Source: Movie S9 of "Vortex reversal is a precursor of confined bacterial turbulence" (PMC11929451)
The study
The authors confine very dense suspensions of swimming Bacillus subtilis (strain 1085, concentrated 180-fold) in arrays of isolated wells 30 µm deep, and test how well radius affects the bacteria's motion.

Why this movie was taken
It shows one well from the small end of the radius range (R = 42.9 µm if Movie S9). The suspension lies between two thin PDMS membranes that let oxygen in; the wells are in the bottom one. Single panel, greyscale, no fluorescent marker and no velocity or vorticity colours; the round region is the well. Inverted microscope, 10× objective, recorded at 50 frames per second for 150 s. Movie S9 is said to play at real-time speed; no clock is printed. Scale bar 20 µm (Movie S9 caption).

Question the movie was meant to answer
How do the bacteria move in a well of this size, and is their motion organised across the well or not?

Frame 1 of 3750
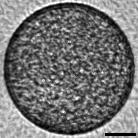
*Bacillus subtilis* cells are packed throughout this well, so each swimmer is constantly pushed by its neighbours and by the fluid they stir. Each rod, 5–8 µm long in this strain [PMC6203773], is driven by rotating flagella that bundle behind it, powered by the proton motive force. Respiration sustains that force, so the oxygen-permeable PDMS matters: in closed channels, dense *B. subtilis* use up their oxygen and slow down [PMC9145994]. As pushers, they drive fluid out along the body axis and draw it in from the sides. In other dense suspensions, these flows and steric alignment produce shifting vortices and jets tens of micrometres across, and a circular wall of similar size can stabilise them into one circulation. The experiment asks whether that happens here.

By the scale bar, the well is about 85 µm across, which fits R = 42.9 µm. Fine, refractile grain fills it to the wall, with no cell-free gap, so the population is dense and fairly evenly spread. Short streaks, probably single rods or small groups, share a direction only locally. Some beside the left wall point inward, but a crosswise slant also runs through grain outside the well, so it is probably partly optical. Bright spots may be rods seen end-on or out of focus, since cells overlap through the 30 µm depth. One frame cannot show swimming or circulation, so collective order remains open.

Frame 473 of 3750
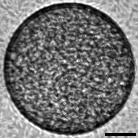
The bacteria rearrange extremely fast, as expected for a population still swimming and stirring its own fluid. Within about 0.3 s the fine grain is almost wholly replaced, keeping only about 3% of its pattern. Passive diffusion of rods this size would probably be far slower, so active motion is the likely cause. The inward-pointing streaks beside the left wall have given way to a more mixed texture. Packing stays fairly even to the wall, so the cells change places without visibly collecting at the edge or leaving a gap.

Rods in the lower left lie parallel in one view between, and a short arc of grain now curves below the centre, but no such group can be followed from one view to the next: each shows new neighbours. Steric alignment may build such groups for a moment, while pusher flows and collisions bend and break them. Overlapping rods at random headings would also produce many of these streaks by chance.

This does not rule out a well-wide circulation. At the 50–60 µm/s reported for collective swimming in this strain [PMC6203773], cells would cross the well between these views, so a steady vortex would also replace the grain. Its presence, and any handedness, remain unresolved.

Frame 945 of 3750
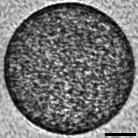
The bacteria show no well-wide pattern that outlasts a moment, and each view catches a fresh arrangement. Midway through the interval, rods in the lower left lie in oblique streaks roughly parallel to the nearby wall, while those nearer the centre lie more crosswise. Now the lower left is mixed grain, and many short streaks across the middle run crosswise or slightly oblique. That crosswise slant also appears in the grain outside the well, so it probably comes partly from the optics rather than from rods choosing an axis. Rods beside the left and right walls do not form a clear tangential band, so any guidance by the wall is weak.

Coarser, brighter grain lies in the lower left in several views, and now mainly below the centre. Such broad bright areas hold their pattern for roughly half a second, longer than the fine streaks but much shorter than the time between these views, so these are probably not one travelling patch. The lower left is also brighter on average, probably from uneven lighting or focus, with changes in density, tilt or depth on top. Circulation remains unproven, while the continued turnover fits a population that is still motile.

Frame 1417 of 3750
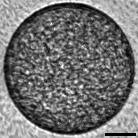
The bacteria present a different set of local directions in each view. Left of and below the centre, streaks lie mostly crosswise in one view, tilt one way in loose, coarse groups in another, tilt the opposite way in a third, and now show no common direction. Local alignment fades within about a third of a second, far less than the time between these views, so these are separate arrangements rather than one neighbourhood turning. Pusher flows and collisions probably break each alignment almost as soon as crowding makes it.

Coarse, bright spots are now scattered across the lower half, in keeping with short-lived changes in rod tilt, depth or density there.

Along the lower-left wall, rods now lie in streaks roughly following the boundary, while farther up the left side others point inward. Both share the crosswise slant seen across the image, which runs along the wall in one place and into it in the other, so this contrast is weak evidence of patchy wall guidance. The changing tilt argues against a fixed alignment pattern here, but body orientation does not give flow direction, so a well-wide vortex remains neither shown nor excluded.

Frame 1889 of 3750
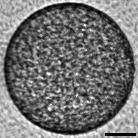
The bacteria are still making and breaking local alignment about halfway through the recording, so no lasting orientation pattern has emerged. In one view, rods right of and above the centre lie mostly crosswise; in a later one, a small group left of and below the centre splays into a fan of oblique streaks. The present view is mixed grain. These are separate glimpses of groups that each last a fraction of a second. The fan may be a brief meeting of differently aligned groups, bent apart by collisions and pusher flows, though rods overlapping in depth could look similar.

The wall-following streaks at the lower left have also become faint and patchy, so the wall has not locked its neighbours into a lasting tangential layer. Coarse, bright grain again lies below the centre, in the part of the well that tends to look brighter, so it need not be a cell cluster.

The grain is replaced as fast now as at the start, with about 3% of its pattern left after 0.3 s, so there is no sign that oxygen has become limiting enough to slow swimming. Travel direction, and thus any well-wide vortex, remains unresolved.

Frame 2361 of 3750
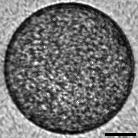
The bacteria align over only part of the well at a time, and the direction at any one site differs from view to view. In one view, rods across and above the centre lie mostly crosswise while coarse oblique streaks lie near the lower-left wall; another shows rounder, mixed grain; another a few steep streaks near the centre. Now an oblique group sloping down to the right lies left of and below the centre. None of these can be traced into the next, since local alignment fades within about a third of a second. Crowding probably aligns neighbours until flow and collisions turn them again, although chance overlap of rods makes similar small groups.

Different neighbourhoods now differ at the same moment: rods at the upper left lie roughly crosswise, while much of the right half shows dot-like grain. Rods tilted into the well's depth could look like this, as could overlapping rods with mixed headings, so loss of streaks need not mean loss of order.

No lasting wall-following layer is visible. A shared circulation could still carry these changing groups, so organisation of motion across the well remains unresolved.

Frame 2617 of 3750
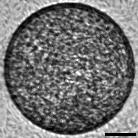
The bacteria briefly align across a larger part of the well than usual in one view, and that order is absent from the next. Early on, oblique streaks again lie left of and below the centre, a new group rather than the earlier one, which could not have lasted the seconds between. Later, rods there lie in coarse, long streaks with much the same tilt, while rods toward the lower right slant the opposite way. Together the two groups roughly follow the lower curve of the well, a hint of concentric alignment that a shared circulation could produce. Two groups tilted independently by crowding could look the same.

Other views show mixed grain, then mostly crosswise rods across the middle. Now the crosswise streaks lie mainly around and above the centre, while rods beside the right wall run steeply along it, more clearly than in almost any other view. The wall probably steers its near neighbours, but for a fraction of a second at a time. With no travel direction readable, a lasting vortex remains unproven, but continued reorientation shows the cells still stirring.

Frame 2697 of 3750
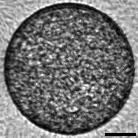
The bacteria reorganise faster than even these closely spaced views can follow. The interval lasts about 3 s, and local alignment is nearly lost within 0.3 s, so neighbouring views are close to independent. In one, rods below the centre lie mostly crosswise; in another they form two oppositely tilted groups, with streaks rising toward the right most distinct; a later one shows crosswise streaks again, and now short, steep streaks lie beside a curved group. Crowding probably keeps rebuilding such patches while shear from neighbouring swimmers and collisions turn them.

The two tilted groups repeat the earlier bowl-like hint. They follow the lower curve more closely than about nine views in ten, yet this is within the normal spread of the changing texture and is soon gone, which weakens it as a sign of stable concentric alignment. Near the lower-left wall, some rods now slant inward, but no more than usual. In confined vortices studied elsewhere, edge cells can also lie at an angle to the wall, so inward-pointing rods alone do not argue against circulation. Its direction and persistence remain unresolved.

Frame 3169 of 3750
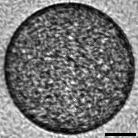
The bacteria go on forming short-lived aligned groups, and the current arrangement again hints at order around the well. Over roughly 19 s, single views show rods right of centre in parallel streaks rising to the right, then mixed grain, then a distinct oblique group near the lower-left wall, and later many rods lying crosswise across the middle. Each is a separate glimpse, because local alignment fades in about a third of a second.

Now rods at the upper left rise toward the right while those right of and above the centre slope down, roughly following the upper curve; some near the lower-right wall also slant along it. A tenth of a second later the upper curve is followed no more closely than in many other views, so this arch is within the usual variation. A shared circulation could align rods this way, but so could separate groups turned by crowding and pusher flows, and the lower left is mixed.

Coarse, bright grain also appears left of centre and is gone later, as expected for brightness that lasts about half a second. The cells evidently keep stirring, but their travel direction, and hence any vortex, remains unresolved.

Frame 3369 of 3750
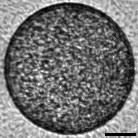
The bacteria lose and rebuild the arched arrangement, so it looks like a recurring chance meeting of local groups rather than the outline of a stable vortex. The interval lasts about 8 s. Early on, rods left of and around the centre lie in rounder, mixed grain. Midway, those left of and below the centre lie mostly crosswise, among the strongest such alignment of the recording, while the upper half follows the well's curve again, more closely than in almost any other view. By now both are gone: the upper half follows the curve less than usual. Each arrangement is largely replaced in about a third of a second, probably because shear and collisions turn rods as fast as crowding aligns them.

Rods at the upper left now lie crosswise or slope down to the right, no longer following the wall. The left half is coarser and brighter than the finer-grained right, a difference that probably owes something to lighting or focus as well as rod tilt and depth. A circulation could persist while body orientations change, so travel direction and any vortex remain unresolved.

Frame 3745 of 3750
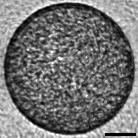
The bacteria are still rebuilding and losing local alignment at the end, and the grain is replaced as quickly as at the start, so oxygen has not visibly become limiting. Over about 15 s, single views show rods around the centre in streaks sloping down to the right, a similar group right of and above the centre, crosswise streaks there, and coarse, bright grain left of centre, with no group traceable from one view to the next.

Now rods above and left of centre lie crosswise or rise gently to the right, meeting finer, mixed grain along an oblique line, possibly where differently oriented groups abut. A thin, steep streak about 15 µm long at the upper right cannot be recognised there 0.25 s earlier. It could be two or three cell lengths of an unseparated chain, or several rods briefly lined up.

No body-orientation pattern has lasted across the well. In PDMS microwells studied elsewhere, *B. subtilis* 3610 formed a single swirl at diameters up to 90 µm and broke into several at 112 µm [PMC8112864], so a well of this width could hold one vortex. A vortex can persist while rods reorient, so these views cannot settle whether motion is organised; that needs tracked flow.

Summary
*Bacillus subtilis* rods drive themselves with flagella powered by the proton motive force, which respiration sustains as oxygen enters through the PDMS. In other dense suspensions, crowding aligns rods while pusher flows bend and break the groups; that balance probably operates here. The file runs at 25 frames per second, giving 150 s.

Rods fill the roughly 85 µm well to its wall and share directions only locally. The fine grain keeps only about 3% of its pattern after 0.3 s, and local alignment is nearly gone by then too; broad bright areas last longer, about half a second. This turnover is as fast at the end as at the start, so the cells evidently stay motile, with no visible slowing from oxygen shortage. Views hint at order and then lose it: rods follow the lower-left wall near 57 s (frame 1417), run along the right wall near 105 s (frame 2617), follow the lower curve near 107 s (frame 2675) and the upper curve near 127 s and 133 s (frames 3169 and 3319). Each is a momentary arrangement. Local order is only about a tenth stronger than a random texture of the same grain would show, so many apparent groups may be chance.

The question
These frames answer the question partly. Body orientation shows no organisation across the well: in the central region rods have no average tendency to circle the centre, and no aligned group can be followed for even a second. A crosswise slant persists throughout, but it is the same at every radius and also occurs outside the well, so it is probably optical.

Whether swimming and flow are organised is not measured here. Body orientation does not give travel direction, and with views 0.28 s apart the cells lose their identity between them. Broad brightness shows no net rotation over the recording, but that test is too weak to exclude a reversing vortex. The well's size matches the one the authors caption as "non-coherent random motion" (R = 42.9 µm), and nothing here contradicts that. It would be notable, because *B. subtilis* in other microwells formed a single swirl at diameters up to 90 µm [PMC8112864], and the authors' flow arrows in a slightly wider well do show well-filling vortices. Tracking flow at the full frame rate would decide it.

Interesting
1. Averaged over the recording, rods about 7–14 µm inside the wall lean very slightly along it, an effect absent near the centre and too weak to see in one frame. The wall may bias its neighbours without organising the interior, or edge optics may contribute. Confidence is low. The inward-pointing rods beside the left wall, in contrast, share the slant of the whole image. Sparse fluorescent cells with labelled flagella, compared with tracer-bead flow, would show how edge cells point and swim.

2. Coarse, bright grain recurs below and left of the centre (frames 945, 1417 and 2361). The lower left is brighter in most views, and a second well shows a similar brightness gradient, so lighting or focus probably explains part of it. The sub-second changes on top may be rods changing tilt, depth or density together. Confidence is moderate that they are transient, low on cause. Fast confocal imaging at several depths would test this.

3. A thin streak about 15 µm long crosses the upper right at the end (frame 3745) and is not recognisable 0.25 s earlier. It could be an unseparated chain, since *B. subtilis* populations can mix single motile cells and chains [PMC8766588], or several rods of 5–8 µm lined up for a moment. Confidence is low. Membrane staining would reveal septa, and mixing in known chains would test whether they alter local alignment.

